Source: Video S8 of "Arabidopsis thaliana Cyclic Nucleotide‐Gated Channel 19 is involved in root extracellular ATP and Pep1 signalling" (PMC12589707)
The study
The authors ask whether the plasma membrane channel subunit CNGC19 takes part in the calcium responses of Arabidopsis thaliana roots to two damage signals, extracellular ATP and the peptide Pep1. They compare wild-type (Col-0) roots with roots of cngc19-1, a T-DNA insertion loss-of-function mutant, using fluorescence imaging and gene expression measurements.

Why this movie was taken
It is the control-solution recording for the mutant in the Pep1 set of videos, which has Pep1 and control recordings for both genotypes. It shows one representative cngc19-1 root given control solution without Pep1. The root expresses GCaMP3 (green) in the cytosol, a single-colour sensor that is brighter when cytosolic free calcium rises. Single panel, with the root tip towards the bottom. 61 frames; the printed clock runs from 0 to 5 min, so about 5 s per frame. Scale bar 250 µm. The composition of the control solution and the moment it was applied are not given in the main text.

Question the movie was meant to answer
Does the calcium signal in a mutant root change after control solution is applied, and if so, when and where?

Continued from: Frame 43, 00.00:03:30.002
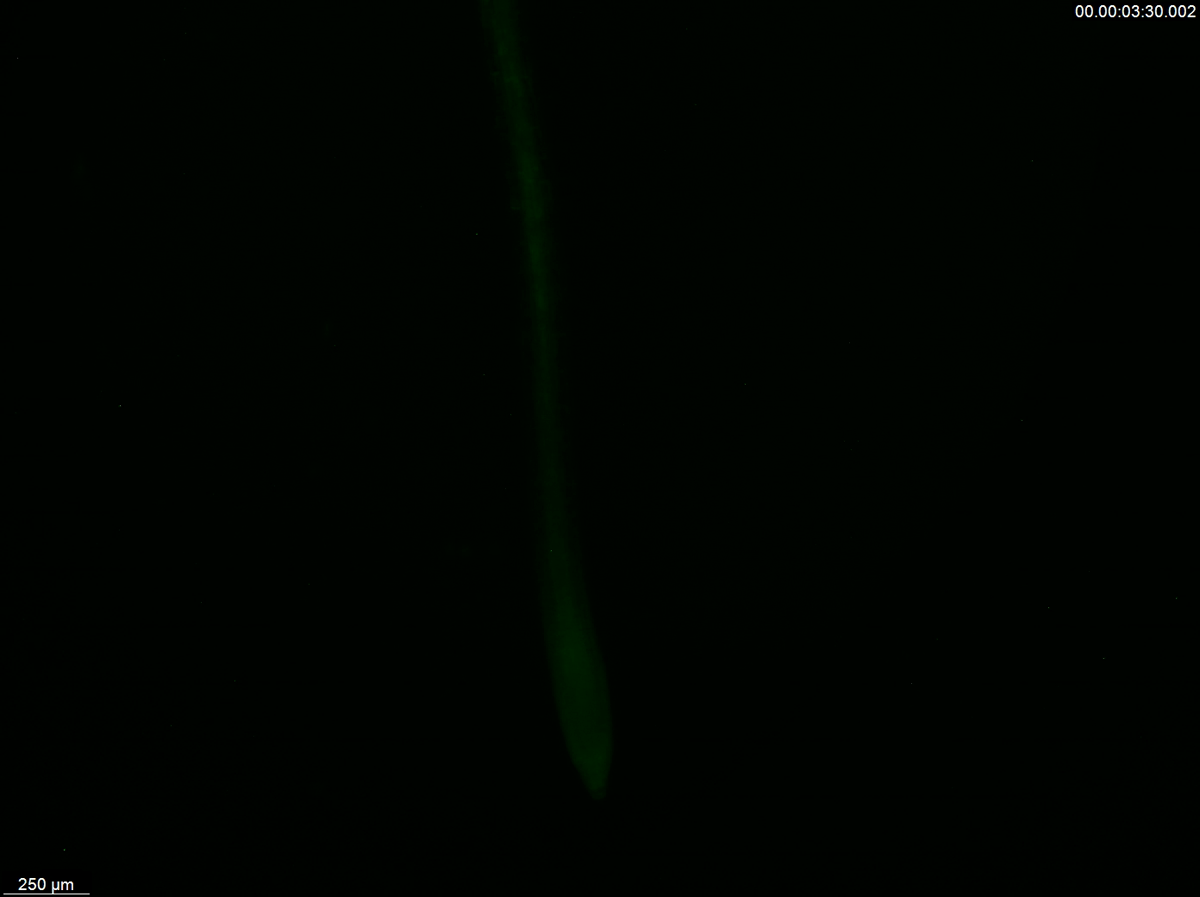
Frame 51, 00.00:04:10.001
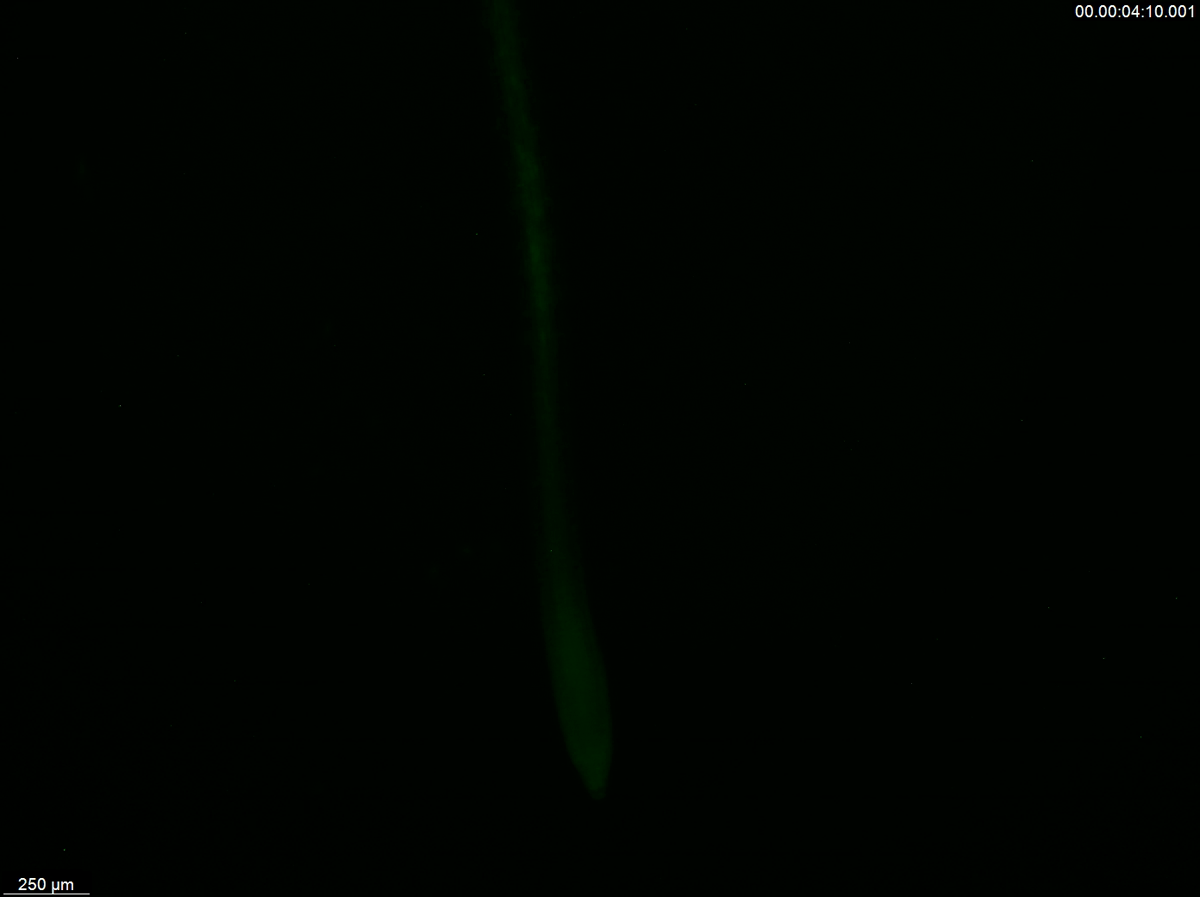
The cells of the root end stay near a steady calcium level: over these 40 s GCaMP3 in the cap, meristem and transition zone is low and nearly even, with no second rise. The tip is still.

The older root changes slightly. GCaMP3 about 1.5 to 1.75 mm behind the tip brightens from roughly 3 min 25 s and levels off by about 3 min 55 s, some 25% above its low point and close to its starting level. This is well above frame-to-frame flicker. It stays in place, and no brightening crosses the millimetre or so between it and the former patch, so a wave from the tip is unlikely. Vascular cells there could be admitting a little calcium independently, which needs neither Pep1 nor CNGC19. The total light from that stretch rises along with the streak, which refocusing alone would not produce, so a small local calcium rise is at least as likely. The tissue also looks more textured, so a focus change may contribute.

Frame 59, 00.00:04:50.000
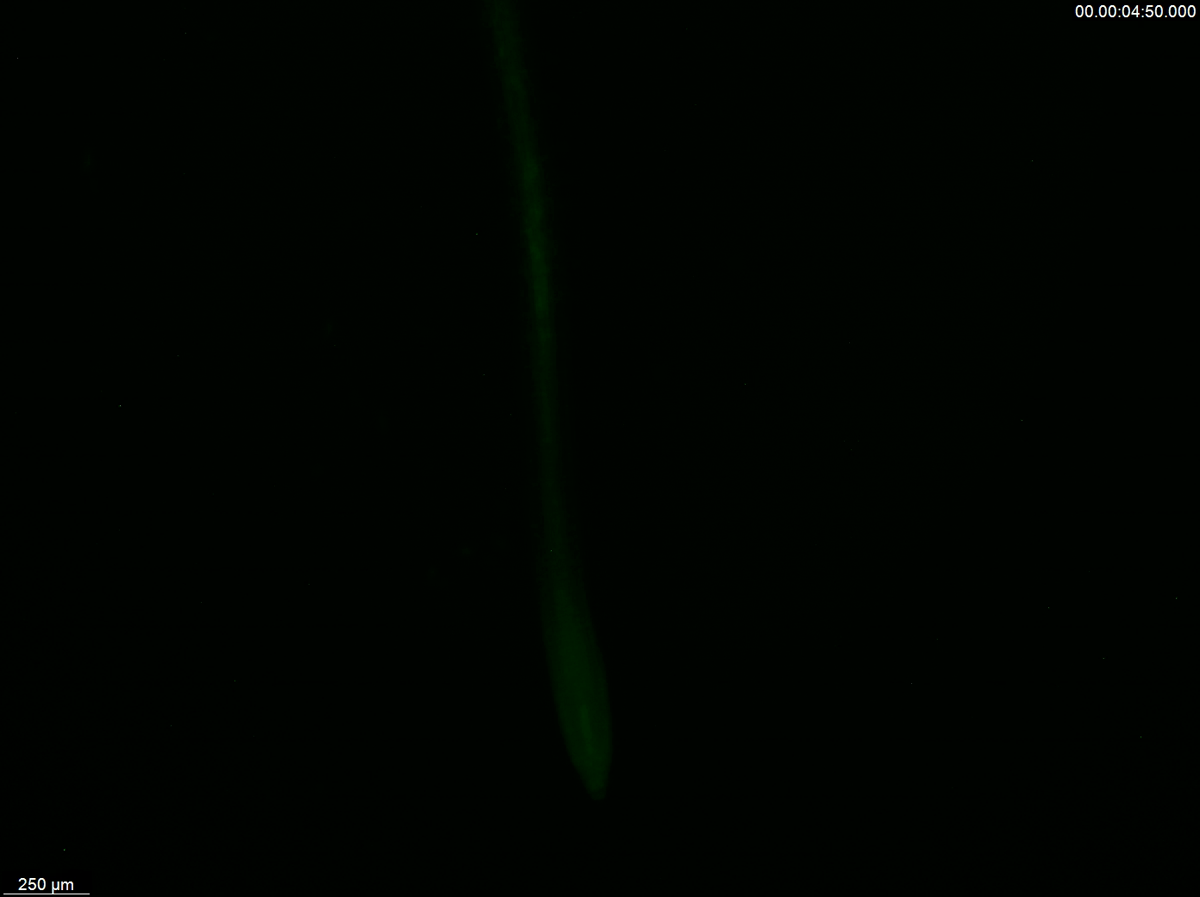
The inner cells of the meristem start a second local calcium rise. GCaMP3 brightens along the central axis about 200 to 250 µm behind the tip, close to where the first episode began, from about 4 min 20 s. It is roughly 30% brighter by 4 min 50 s, so the climb has lasted about 30 s and is not flicker. From there it extends toward the tip, reaching about 150 µm by 4 min 35 to 40 s, the opposite direction to the first episode. The strand is narrow, about 35 µm across, as expected for young vascular cells and their initials. The cap and outer layers hardly follow, and no front travels into the older root.

The tip holds its position and the root outline keeps its sharpness, so no fresh push is needed and a focus change is a weaker explanation. Like the first episode, which began before the displacement, this rise has no visible trigger. These cells may therefore fire intermittently, with calcium entry briefly exceeding removal, without Pep1 or CNGC19.

The older root's axial streak persists at a steady level, giving no sign of a growing calcium response there.

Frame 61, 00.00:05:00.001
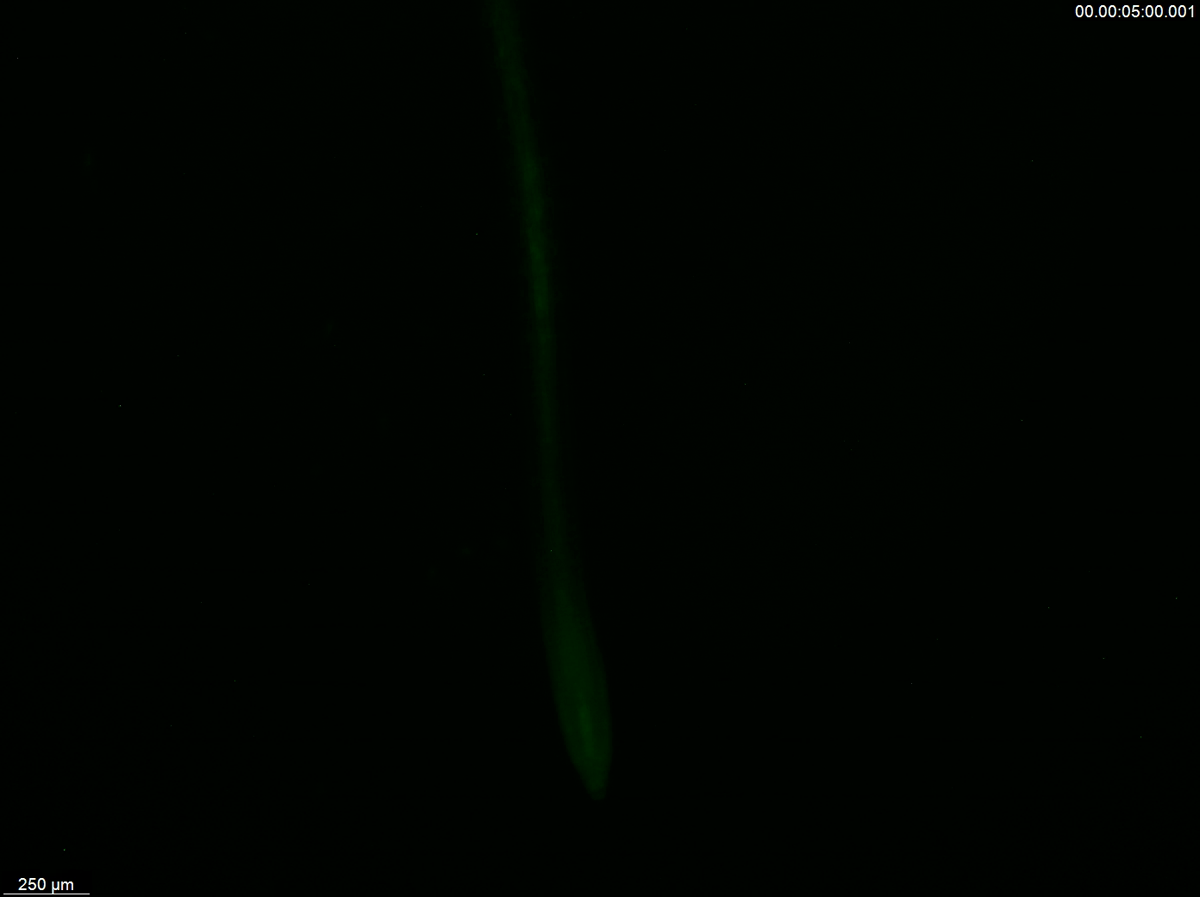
The inner meristem cells strengthen their second calcium rise as the recording ends, and it is still climbing. GCaMP3 about 200 to 240 µm behind the tip reaches roughly 50% above its level at 4 min 10 s, so the rise has lasted about 40 s. It continues to extend tipward along the axis, and its brightest point shifts from about 240 to 210 µm, while the outer cap and the older root show no matching gain. It remains slightly dimmer than the same tissue was at 0 s. The tip is still and its outline unchanged, so a local calcium rise is the likelier reading, though a single-colour sensor cannot exclude a small internal focus drift.

Over five minutes, this mutant root shows no strong or root-wide calcium response. Its inner meristem brightens twice, and the first time it does so before the solution probably arrived. If these are calcium, they need neither Pep1 nor CNGC19, and intermittent activity of the inner cells explains their timing better than handling does. Only the small older-root gain just after the probable application is timed as a response to solution should be. With one root and no labelled application time, this remains provisional. These changes mark the background a Pep1 response would have to exceed.

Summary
Cytosolic calcium in a root cell is set by the balance between entry channels and removal by pumps and exchangers. GCaMP3 reports a shift in that balance as brightness. This cngc19-1 root, given no Pep1, never showed a strong, root-wide response. From about 15 to 20 s, with the root still, a strand of inner meristem about 260 µm behind the tip began to brighten; it was about 40% up by 40 s. At 45 s the whole field flashed, and by 50 s the tip was displaced about 50 µm, so solution probably arrived then. The rise continued to roughly double, shifted to about 380 µm by 1 min 50 s, and was over by about 2 min 40 s. The older root, beyond about 1.4 mm, brightened modestly at 50 s, peaked near 1 min 30 s to 1 min 45 s and fell back. The root from about 350 to 1200 µm then sank to 40 to 55% below its starting level, while the cap lost less than a fifth. A second rise began at 200 to 250 µm at about 4 min 20 s, extended tipward and was still growing at 5 min. Tilt, focus or the surrounding liquid could explain part of these changes.

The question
Partly. The movie clearly shows no strong or root-wide calcium increase over five minutes. Application is not labelled, but the flash at 45 s and the displacement at 50 s, matched in the sister recordings, place it at about 45 to 50 s. The main local signal, in the inner meristem, began about 30 s earlier, so solution did not start it, though it may have strengthened it. The later meristem rise, from about 4 min 20 s, has no visible trigger. The best-timed candidate for a response is the older root's gain of 15 to 35% at 50 s, growing slightly to about 1 min 30 s. It could be touch or osmotic calcium, or optics; the wild-type control root shows an abrupt older-root step too. In the Pep1 recordings the older root rises about 2.5-fold in one mutant root and 5- to 6-fold in one wild-type root within about 15 s of the flash, well above anything here. Single roots cannot show how genotype matters.

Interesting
1. The inner tissue may fire spontaneously. Each brightening starts 200 to 260 µm behind the tip, with the root still and no visible trigger (about 15 to 20 s, then 4 min 20 s). The first moves toward the older root, the second toward the tip. The axial streak at 0 s could be the tail of an earlier episode. Developing vascular cells are likely sources. Moderate confidence in the changes, low in the cause. Test: long, undisturbed confocal recordings of wild type and mutant with a ratiometric sensor, with and without a calcium-entry blocker.

2. Much of the root ends at about half its starting brightness, but the cap does not, and the wild-type control returns near its start. The mutant may have begun above rest, or pH or liquid depth may have changed. Low confidence. Test: co-express a calcium-insensitive, pH-matched fluorescent protein and measure the ratio.

3. The older root, about 1.6 mm back, brightens again from about 3 min 25 s without any front linking it to the tip, by about 25%. Independent vascular calcium entry is possible; a focus change may contribute. Low confidence. Test: image optical sections there through several control applications.

